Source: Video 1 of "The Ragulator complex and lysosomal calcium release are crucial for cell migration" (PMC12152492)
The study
The authors ask how lysosomes, and calcium released through the lysosomal channel TRPML1, relate to the movement of immune cells. They use human cell lines, mouse dendritic cells and mouse inflammation models, with drugs that act on TRPML1 or myosin II.

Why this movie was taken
It is the vehicle (DMSO) control of a set of four; the companion movies use a TRPML1 agonist (MLSA-1), a TRPML1 antagonist (MLSI-3) or the myosin II inhibitor blebbistatin. Wild-type mouse bone marrow-derived dendritic cells, treated with LPS, are embedded in a 3D type I collagen gel (1.5 mg/ml) in an ibidi µ-Slide Chemotaxis chamber, with the chemokine CCL19 (5 µg/ml) on one side. Filming began after 30 min of incubation. The image is a single greyscale panel; no fluorescent marker is mentioned for this movie. Frames are 1 min apart, 92 in the file. No clock, scale bar or label is visible in the frames seen, and the side holding CCL19 is not marked.

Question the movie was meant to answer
How do untreated dendritic cells move and what shapes do they take in a 3D collagen gel with CCL19, as a baseline for the drug-treated cells?

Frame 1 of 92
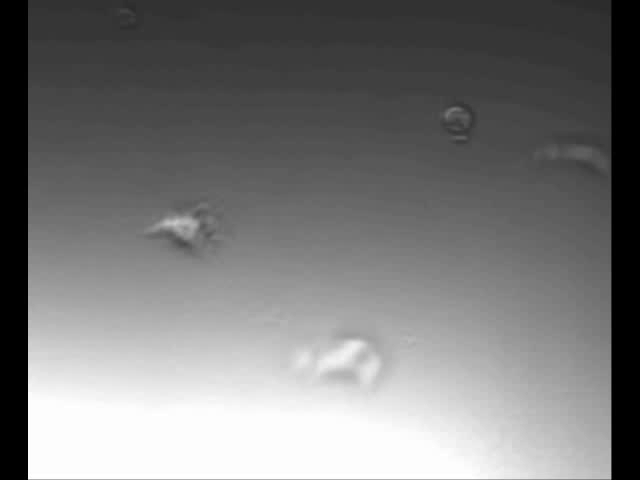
The dendritic cells are already in different shapes half an hour into incubation with CCL19, as expected of cells caught at different stages of polarising and moving. One tapers to a point at one end and carries irregular, veil-like protrusions at the other, probably a contracted rear and an actin-rich front. A second is bent, with a small rounded piece beside it that could be a connected lobe or separate material; it lies out of focus, so its outline is uncertain. A third is long and curved, while a compact round cell shows no clear front or back and may be resting, poorly activated or dying.

In other work, LPS matures dendritic cells and raises CCR7, the receptor for CCL19, which guides them toward lymph nodes. In collagen they need little adhesion: actin pushes the front through pores, while myosin II contracts the rear and helps squeeze the nucleus through. Calcium leaving lysosomes through TRPML1 is thought to promote that rear contraction.

These DMSO-treated cells keep TRPML1 and myosin II free of drug, so they set the baseline for shape and movement. A single unlabelled frame shows shape only; speed, direction and any bias toward CCL19 remain to be seen.

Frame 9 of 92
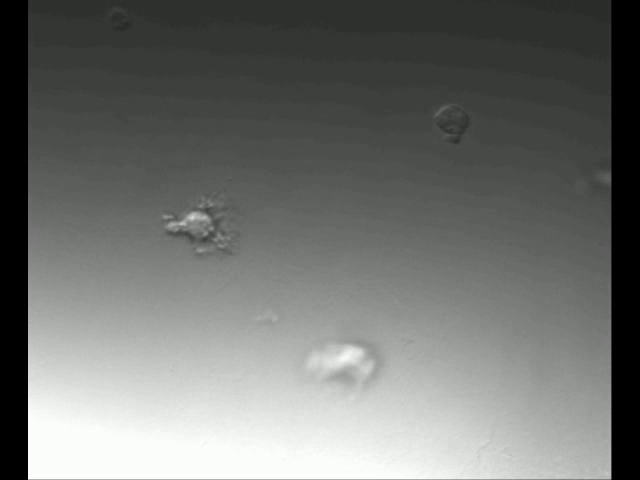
The polarised dendritic cell is crawling, slowly, with its veiled side leading, which supports the earlier reading of front and rear. Over 8 min its body and tail both advance by less than a cell body's length, while the front spreads into a wider fan of branched protrusions that change from minute to minute. Actin is probably probing several pores at once, before the cell commits to one path. The pointed rear shortens into a blunt, knobby tail, as expected if myosin II is pulling it in, though loss of attachment to the collagen could contribute.

The long curved cell travels farther and is leaving the field, its trailing end moving faster in the last few minutes. Both cells head the same way, but two cells cannot establish a bias toward the unmarked CCL19.

The bent cell becomes more compact as its small lobe draws toward the body, favouring a connected lobe over separate material. The round cell keeps a small knob and barely moves, so motility differs widely even without drug.

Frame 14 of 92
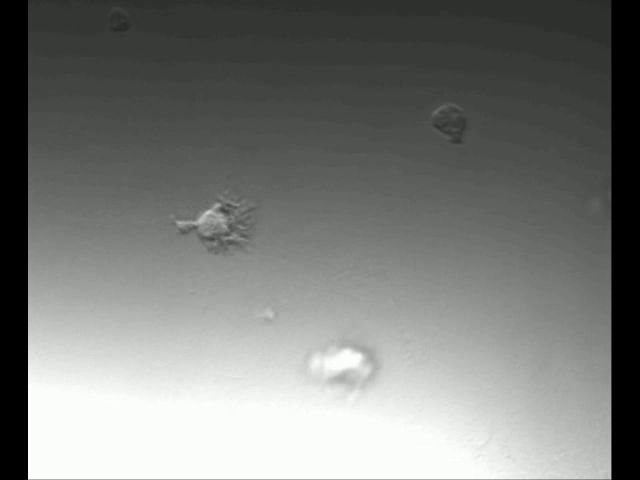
The polarised dendritic cell keeps crawling in the same direction, its front and body now outpacing its rear. In 5 min the body advances by roughly half its width and the tail tip by somewhat less, so the rear is drawn into a thin stalk ending in a small branched tip. The tip is probably held by collagen or residual adhesion, and myosin II may not yet have freed it; stalk thinning could also be passive stretching.

At the front, two separate clusters of protrusions merge into a nearly continuous fan. One long side branch extends midway and is gone by the end, consistent with actin-driven probing in which unproductive branches are withdrawn.

The round cell becomes slightly pear-shaped around its knob, which might be weak polarisation, but it barely moves. The bent cell stays put; its brightening follows the illumination. Most of the long curved cell has left, and the faint blur remaining near the edge could be its rear or another cell.

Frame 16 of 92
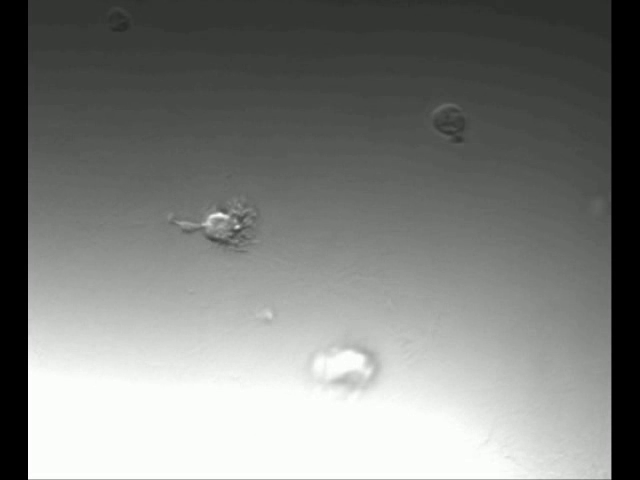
The polarised dendritic cell moves its body forward while its tail stays anchored, so the stalk between them lengthens and thins. In 2 min the body advances by about a fifth of its width, but the tail tip makes no forward progress. This strengthens the idea that collagen or residual adhesion holds the tip, and suggests the stalk is being stretched by the advancing body; myosin II may be pulling on it without yet freeing it.

The leading edge gains little ground, so the body is catching up with its protrusions. Those along the flanks shorten, and several remaining lower ones lie closer to the line of travel. The cell is probably withdrawing side branches, though the body's sharper relief suggests it also shifted in depth, which could hide some of them.

The round cell loses its slight pear shape and its knob now sits on a narrower neck, so the earlier hint of polarisation did not last. The bent cell stays in place.

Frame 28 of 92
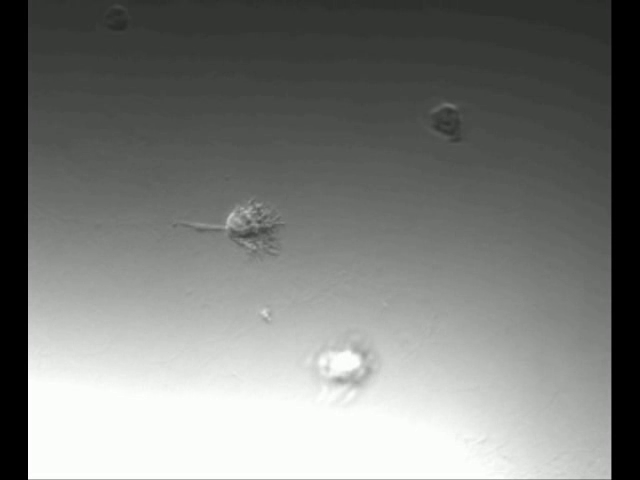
The polarised dendritic cell keeps advancing while its rear stays anchored, so the tail is drawn into a longer, thinner tether. Over 12 min the body moves a little less than its own width, but the tail tip barely shifts and the stalk lengthens by half or more. The stalk's swelling flattens until only a slight thickening and a shallow bend remain partway along, probably because its contents stretch out or flow into the body. Front advance therefore continues without rear release. Myosin II may be tensioning the tether, but shape alone cannot show that.

The actin-rich front keeps pace with the body and reorganises: its protrusions separate into clusters on either side, then spread back across the middle. The cell is probably testing several pores while holding one overall direction.

The round cell draws its knob closer and becomes angular, without travelling. The bent cell compacts further without migrating; streaks beside it sharpen and may be protrusions, although a focus shift could reveal them. The faint blur near the edge has gone.

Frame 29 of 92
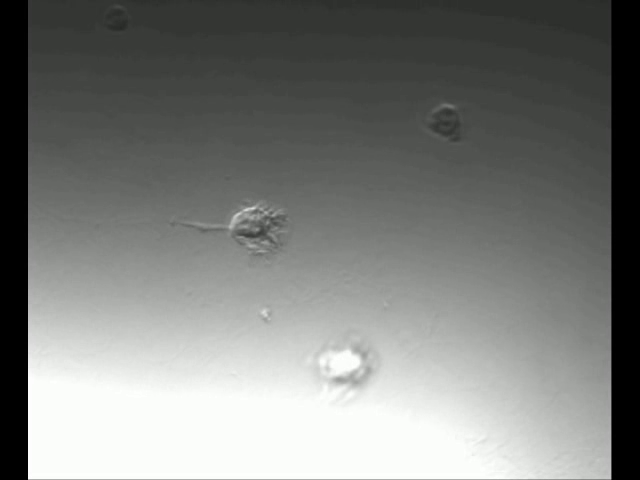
The polarised dendritic cell takes another small step against its anchored tail: in 1 min the body advances by under a tenth of its width while the tail tip stays put, so the tether lengthens slightly. A slight thickening with a shallow bend persists partway along it. This could be cytoplasm left behind or a spot where collagen deflects it, and there is still no sign of rear release.

The front moves forward with the body as its separate spikes give way to shorter, more fold-like protrusions, with a faint curved margin just ahead. Actin is probably remodelling thin veils within a minute, although the body's sharper outline suggests a depth shift that could also alter which protrusions show.

The round cell and the bent cell stay in place without clear polarisation.

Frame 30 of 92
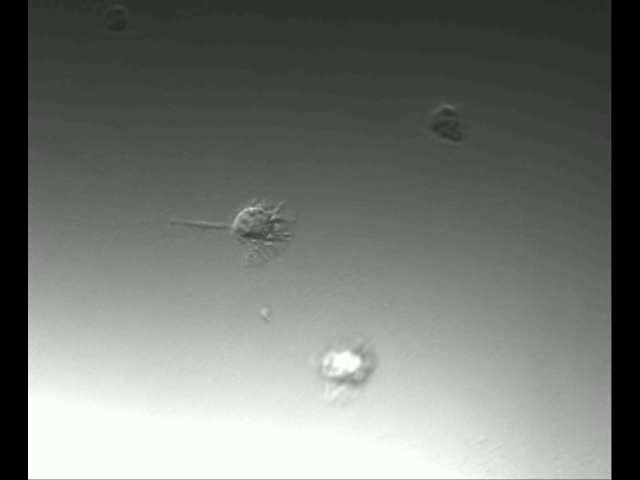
The polarised dendritic cell spreads a thin veil along one flank while straight spikes extend at its front, replacing the shorter folds of a minute ago. The veil has a smooth, curved outer edge and fine radial ribs, which supports reading the faint margin in the last note as membrane. It is probably a sheet of branched actin stiffened by bundles or folds, sampling a wide area of gel beside the line of travel. A depth shift between the frames may have revealed part of it.

The body itself gains only a few percent of its width and the tail tip holds, so protrusion is much faster than whole-cell movement. The tether looks straighter and its shallow bend is less evident, consistent with tension, but still without rear release.

The round cell becomes more triangular, with one blunt corner, but stays in place; focus may contribute, and its earlier hint of polarity did not last. The bent cell keeps its streaks and shows no clear migration.

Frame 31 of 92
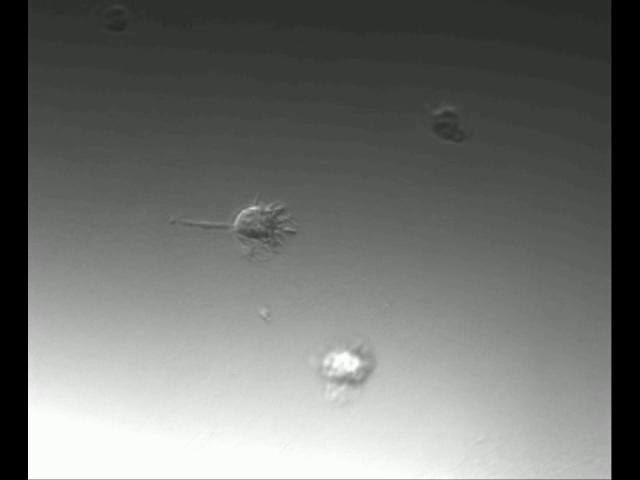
The polarised dendritic cell appears to fold back or withdraw part of its flank veil about a minute after spreading it, while its front fans out again. The veil's smooth outer edge breaks into irregular ribs and folds lying closer to the body. Its actin sheet has probably ruffled or partly collapsed without finding a useful path, though a small focus change could hide its thinnest margin. At the front, spikes splay more widely and one thicker, blunt protrusion points along the line of travel, but whether it will guide the body is not yet clear.

The body gains only a few percent of its width and the tail tip stays put, so protrusions still turn over far faster than the cell moves or its rear releases.

The round cell's blunt corner becomes a distinct small lobe behind a slight constriction, perhaps local cortical contraction or a bleb, without travel. The bent cell stays in place as its straight streaks become more crumpled, which favours flexible protrusions over collagen fibres.

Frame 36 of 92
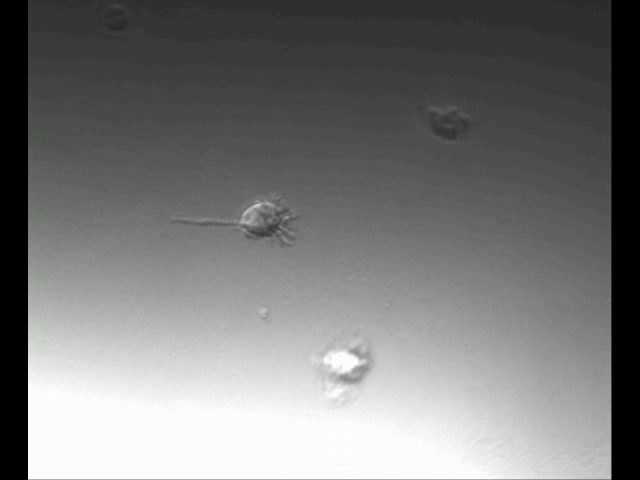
The polarised dendritic cell withdraws its flank veil and concentrates its protrusions at the front, while the body keeps inching away from its anchored tail. The veil shrinks over the first 2 to 3 min and does not return, strengthening the view that this sampling branch was unproductive. The front also shortens, then sends out new, well-separated fingers, probably as actin rebuilds elsewhere. The thick blunt protrusion is no longer distinct, so there is no sign that it became the guiding path. In 5 min the body gains roughly a fifth of its width and the tether lengthens slightly, still without rear release.

The round cell takes its lobe back into the body and broadens, extending a pointed corner on the opposite side, without clear travel. The lobe lasted about 3 min, rather long for a typical bleb, so slower cortical reshaping seems more likely; rotation or a depth change could contribute. The bent cell stays in place.

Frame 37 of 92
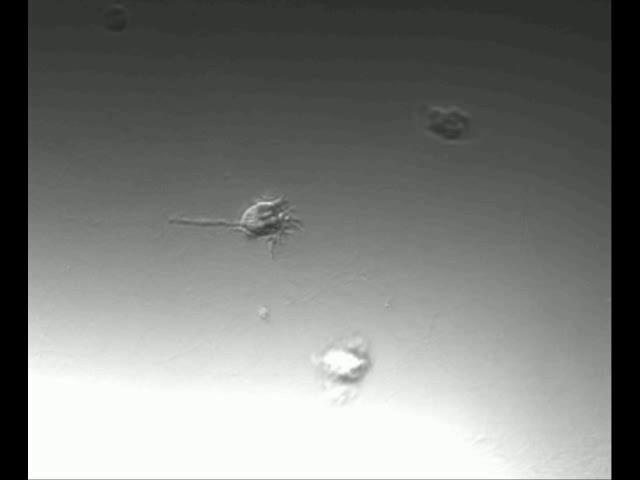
The polarised dendritic cell redirects some of its probing sideways: within a minute, it pushes a thin, tapering spike out from one flank, nearly at right angles to its line of travel. Over the same minute, the thicker fingers at that side of the front give way to thinner, splayed ones. This is probably rapid actin turnover, with some protrusions withdrawn as others form, so the concentration of protrusions at the front described in the last note was not lasting. Collagen texture nearby sharpens too, so a small focus shift may have revealed part of the spike.

The body and tail tip make no clear progress, and the tether keeps its length. Protrusion therefore continues without measurable travel or rear release, and one spike does not show that the cell is turning.

The round cell loses its pointed corner and shows a shallow notch between two rounded lobes, possibly cortical reshaping or a changed focal plane, without travel. The bent cell stays in place, its folds only slightly rearranged.

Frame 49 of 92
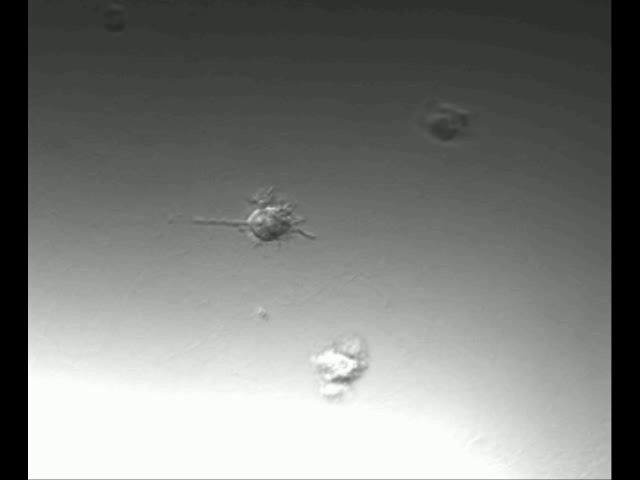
The polarised dendritic cell suddenly draws in the far part of its tail without moving its body any faster. After a long anchored phase, the dense end of the tether jumps toward the body by about two-thirds of a body width within a single minute, 8 to 9 min into the interval. It then creeps back by roughly a fifth of a width over the last 3 min. The tether shortens by about a third at the jump and is still a fifth or more shorter at the end. Small specks stay exactly where the tip had been, so a thin retraction fibre has probably remained attached there while the tail's contents recoiled. The tether keeps a crisp end and the nearby gel does not blur, which argues against a general focus change, though a tilt of the far tail alone is possible. The speed fits elastic recoil of a stretched tail as well as a burst of myosin II contraction.

The body advances by only about a fifth of its width over the 12 min and becomes rounder. At the front, the sideways spike is lost, and a long forward spike appears and withdraws before a thicker, bent one forms, so actin-driven probing continues.

The round cell separates into clearer lobes, then rounds again without travel, consistent with cortical reshaping. The bent cell's lower folds gather into a compact lobe, though focus may contribute.

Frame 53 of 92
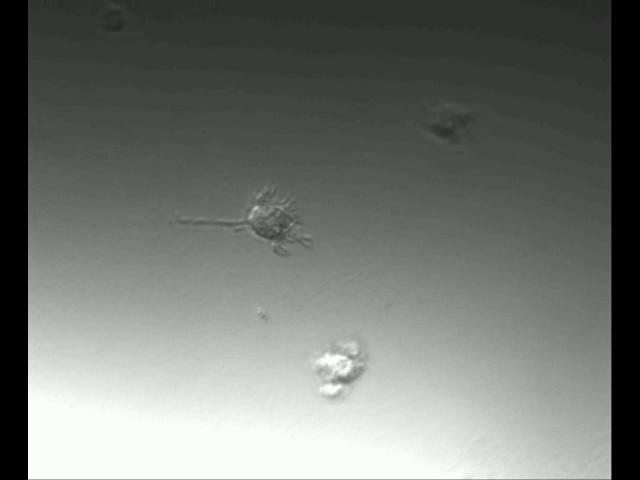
The polarised dendritic cell refills its tail backward while its body stays almost in place. Over 4 min the dense end of the tether extends steadily rearward by about a third of a body width, along the same line and toward the specks left at the old tip, which merge with it. The earlier recoil is therefore being undone. Cytoplasm is probably flowing back along a fibre that stayed attached, so the rear is likely still anchored and that recoil was no lasting release. The far tail returning into focus would look similar, but the tether and nearby gel keep their sharpness throughout.

The front shifts its probing around the cell. The bent forward spike gives way to a fan of straight fingers; protrusions then gather into clusters toward both flanks, and finally short spikes spread around the front again, with rounded, paddle-like flaps on one side. Actin is probably making both spikes and small sheets, none lasting long enough to guide the body, which gains only a few percent of its width.

The round cell becomes more angular but also blurs, so focus may contribute, and it does not travel. The bent cell stays in place, keeping its compact lower lobe.

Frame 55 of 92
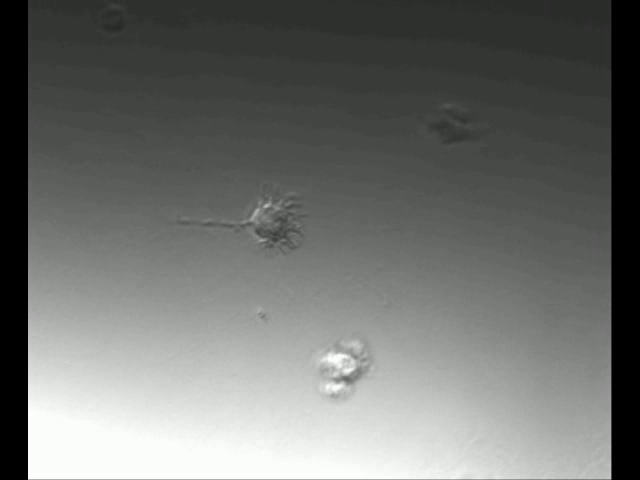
The polarised dendritic cell keeps rebuilding its front without getting much further. Within the first minute the paddle-like flaps disappear and straight, forward-pointing fingers take their place. A minute later these give way to a denser crown of thinner, partly curled spikes. Actin is probably switching between sheet-like and finger-like protrusions as branches meet collagen and withdraw. The body gains only a few percent of its width and the tail tip holds, which supports a rear that is still anchored. The tether looks slightly more uneven, perhaps from cytoplasm gathering along it, but focus could account for that.

The round cell changes from angular to more elongated, with a blurred taper pointing roughly the way the polarised cell travels. Its earlier asymmetries did not last, so this is not yet evidence of polarisation. The bent cell shifts by less than a tenth of its width and keeps its lobes, too little to count as migration.

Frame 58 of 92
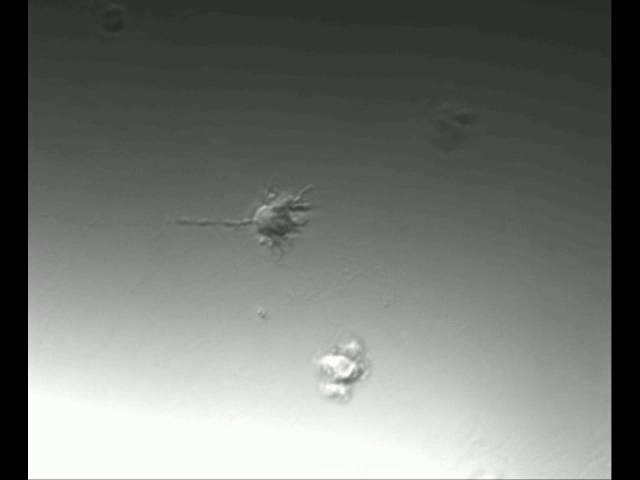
The polarised dendritic cell clears protrusions from much of its crown and gathers thicker fingers at the front, while one flank puts out a short-lived flap. In the first minute, the dense curled spikes give way to forward fingers and an elongated flank flap. The flap then looks like a small loop joined to the body only faintly, and by the last minute just thin curled remnants are left. It is probably an actin sheet that curled and was withdrawn; a macropinocytic cup is possible, but no uptake is visible, and a slight focus shift could hide its connecting membrane.

The body gains only a few percent of its width and the tail tip stays put, so the tether still shows no rear release. The front's new grouping has not yet become a guiding path.

The round cell loses its taper between 1 and 2 min and breaks into blurred lobes, so that asymmetry was not lasting polarisation, although defocus contributes. The bent cell only rearranges its lobes slightly.

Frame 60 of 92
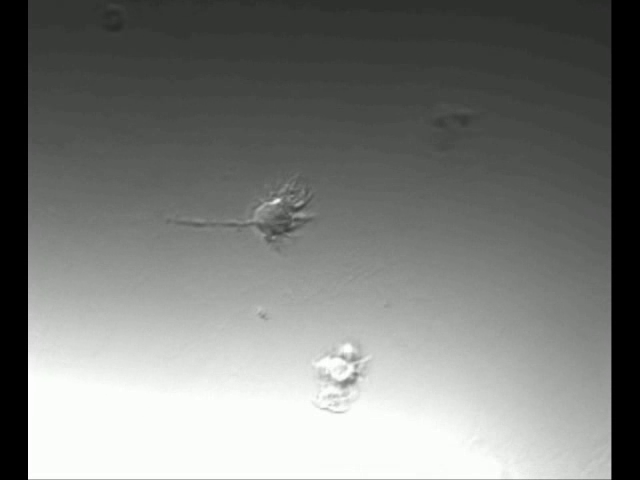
The bent dendritic cell becomes much more active, spreading its compact lower lobe into a thin veil while its body stays in place. The lobe first pushes out as a rounded, loop-edged flap. In the next minute it widens into a rippled sheet with a scalloped margin, and a thin straight spike appears on another flank. Actin is probably driving the sheet outward: its internal folds fit a ruffling veil better than a smooth, pressure-driven bleb. Sharper focus may exaggerate the change. This is protrusion without travel, so the cell is alive and probing but not yet clearly polarised.

The polarised cell replaces its thick forward fingers with splayed ones, then a denser, curved fan on one side of the front, as the opposite flank's curled remnants shrink. Its body makes no clear progress. Its tether now reaches back almost to the old tip position, so the tail has regained nearly all the length it lost in the recoil, and it is uneven along its length, perhaps with cytoplasm gathered into segments.

The round cell's lower lobe fades, but defocus prevents a firm reading.

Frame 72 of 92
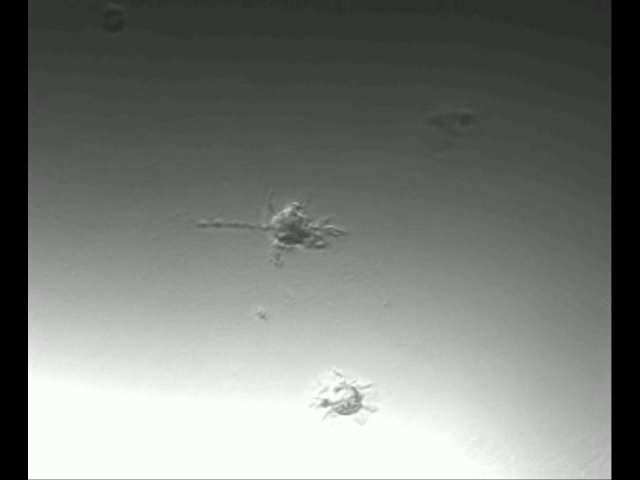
The polarised dendritic cell first pulls against a hinge in its tether, then frees its rear as its body speeds up. For about 6 min the body makes little forward progress but sways off the tether's line, so the tether kinks at a fixed point close to the body, where a short side strand had persisted. A second strand briefly joins the body to that point. Collagen or residual adhesion probably holds the tether there as well as at its tip. As the body pulls ahead, a gap opens at the hinge for about 5 min and the far tether looks beaded; the link has probably thinned or tilted out of view, because the tail later follows the body. The body then advances nearly half its width. The tail tip holds until the last 2 min, then moves forward by roughly two-thirds of a body width, and the tether is again straight and continuous. Unlike the earlier recoil it leaves no specks and the whole tether shifts, so true release is likely. Myosin II contraction or elastic recoil could drive it; the body starts advancing before the tip moves. The front gathers into a forward point, leaving remnants along the flanks.

The bent cell makes its first clear move. It replaces its veil with spikes, puts up a brief flap on another side and absorbs its upper lobe. It then rounds up and shifts most of a body width toward the former veil, mainly within about 2 min. It ends ringed with spikes, so it has travelled without keeping an obvious front or rear.

The round cell stays put and out of focus.

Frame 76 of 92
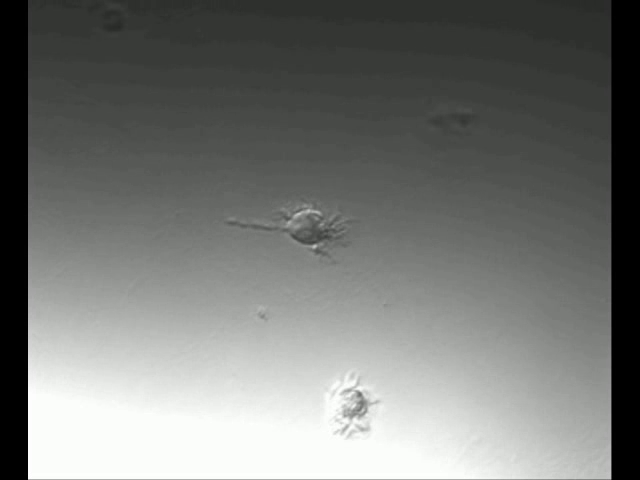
The polarised dendritic cell is now moving as a whole, with its rear coming forward faster than its body. The tail tip advances in every one of the 4 min, quickest near the end, covering about three-quarters of a body width while the body gains a little under half. The tether therefore shortens by about a fifth, and its tip stays distinct, which strengthens the case for true release rather than loss of focus. Steady retrieval suits myosin II contraction better than one elastic snap, although repeated small detachments could look similar.

The body becomes a smooth oval as the remnants beside its rear disappear. The forward point gives way to a fan of short fingers, and one thicker flank branch grows, then thins, so actin-driven probing continues during travel.

The bent cell slows, shifting by only a fraction of its width. It briefly spreads a veil, then gathers protrusions into tufts at opposite ends, so its earlier move has not become sustained migration. The round cell stays put and blurred.

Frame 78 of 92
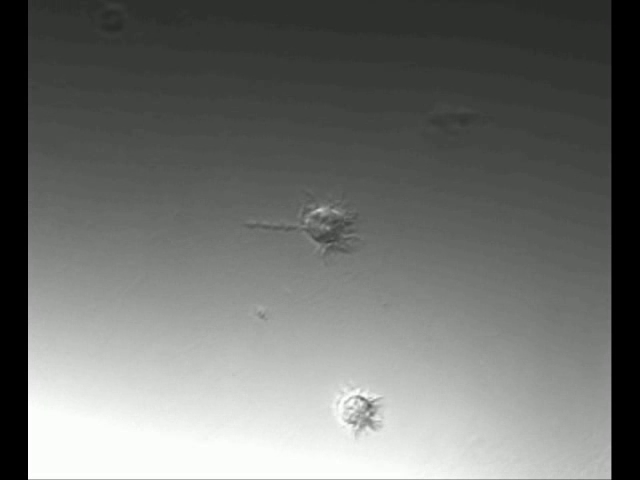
The polarised dendritic cell now carries its body and tail forward together, a change from the last note, when the rear was catching up. Over 2 min each advances about half a body width, so the tether keeps its length. The body is moving roughly twice as fast as before, and release of the rear may have removed a drag on it; myosin II contraction and actin-driven protrusion may now be better matched, though neither is measured here.

The leading finger tips gain little ground, so the body is moving into space already probed. The front fan first splays into curled fingers with a forked flank branch, then becomes shorter spikes around the front and flanks. The smooth body turns rough, from surface ruffles or a focus change.

The bent cell shifts about a quarter of its width. Its opposite tufts shrink, the lower one passing through a ruffled lobe, and its clearest spikes now gather partly on the side toward which the polarised cell travels. This could be early polarisation, but one minute is too brief to tell.

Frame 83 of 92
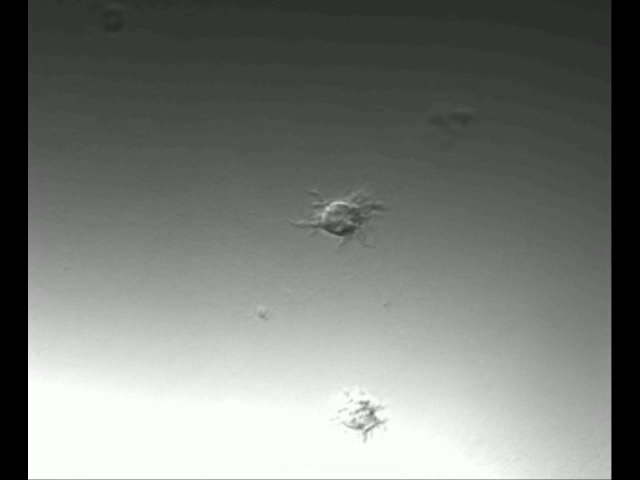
The polarised dendritic cell keeps retrieving its rear as its body slows. Over 5 min the tail tip advances about a full body width, fastest in the middle minutes, while the body gains only about a third of its width, so the tether loses nearly half its length. The faster travel in the last note was therefore brief, and freeing the rear has not by itself sustained speed. Steady shortening suits continued myosin II-driven retraction, though membrane tension could also draw the tail in.

Its actin-rich protrusions are less confined to the front: a long flank spike comes and goes, folded flaps form on the other flank, then separate branches radiate, some beside the tail. The cell may be repolarising or just probing again, since its longest branches still point forward.

The bent cell barely travels. Its spikes give way to a lower veil, then ruffles on opposite sides, then ragged spikes, so the hinted polarisation did not hold; saturation and focus obscure its body outline. The round cell stays put and blurred.

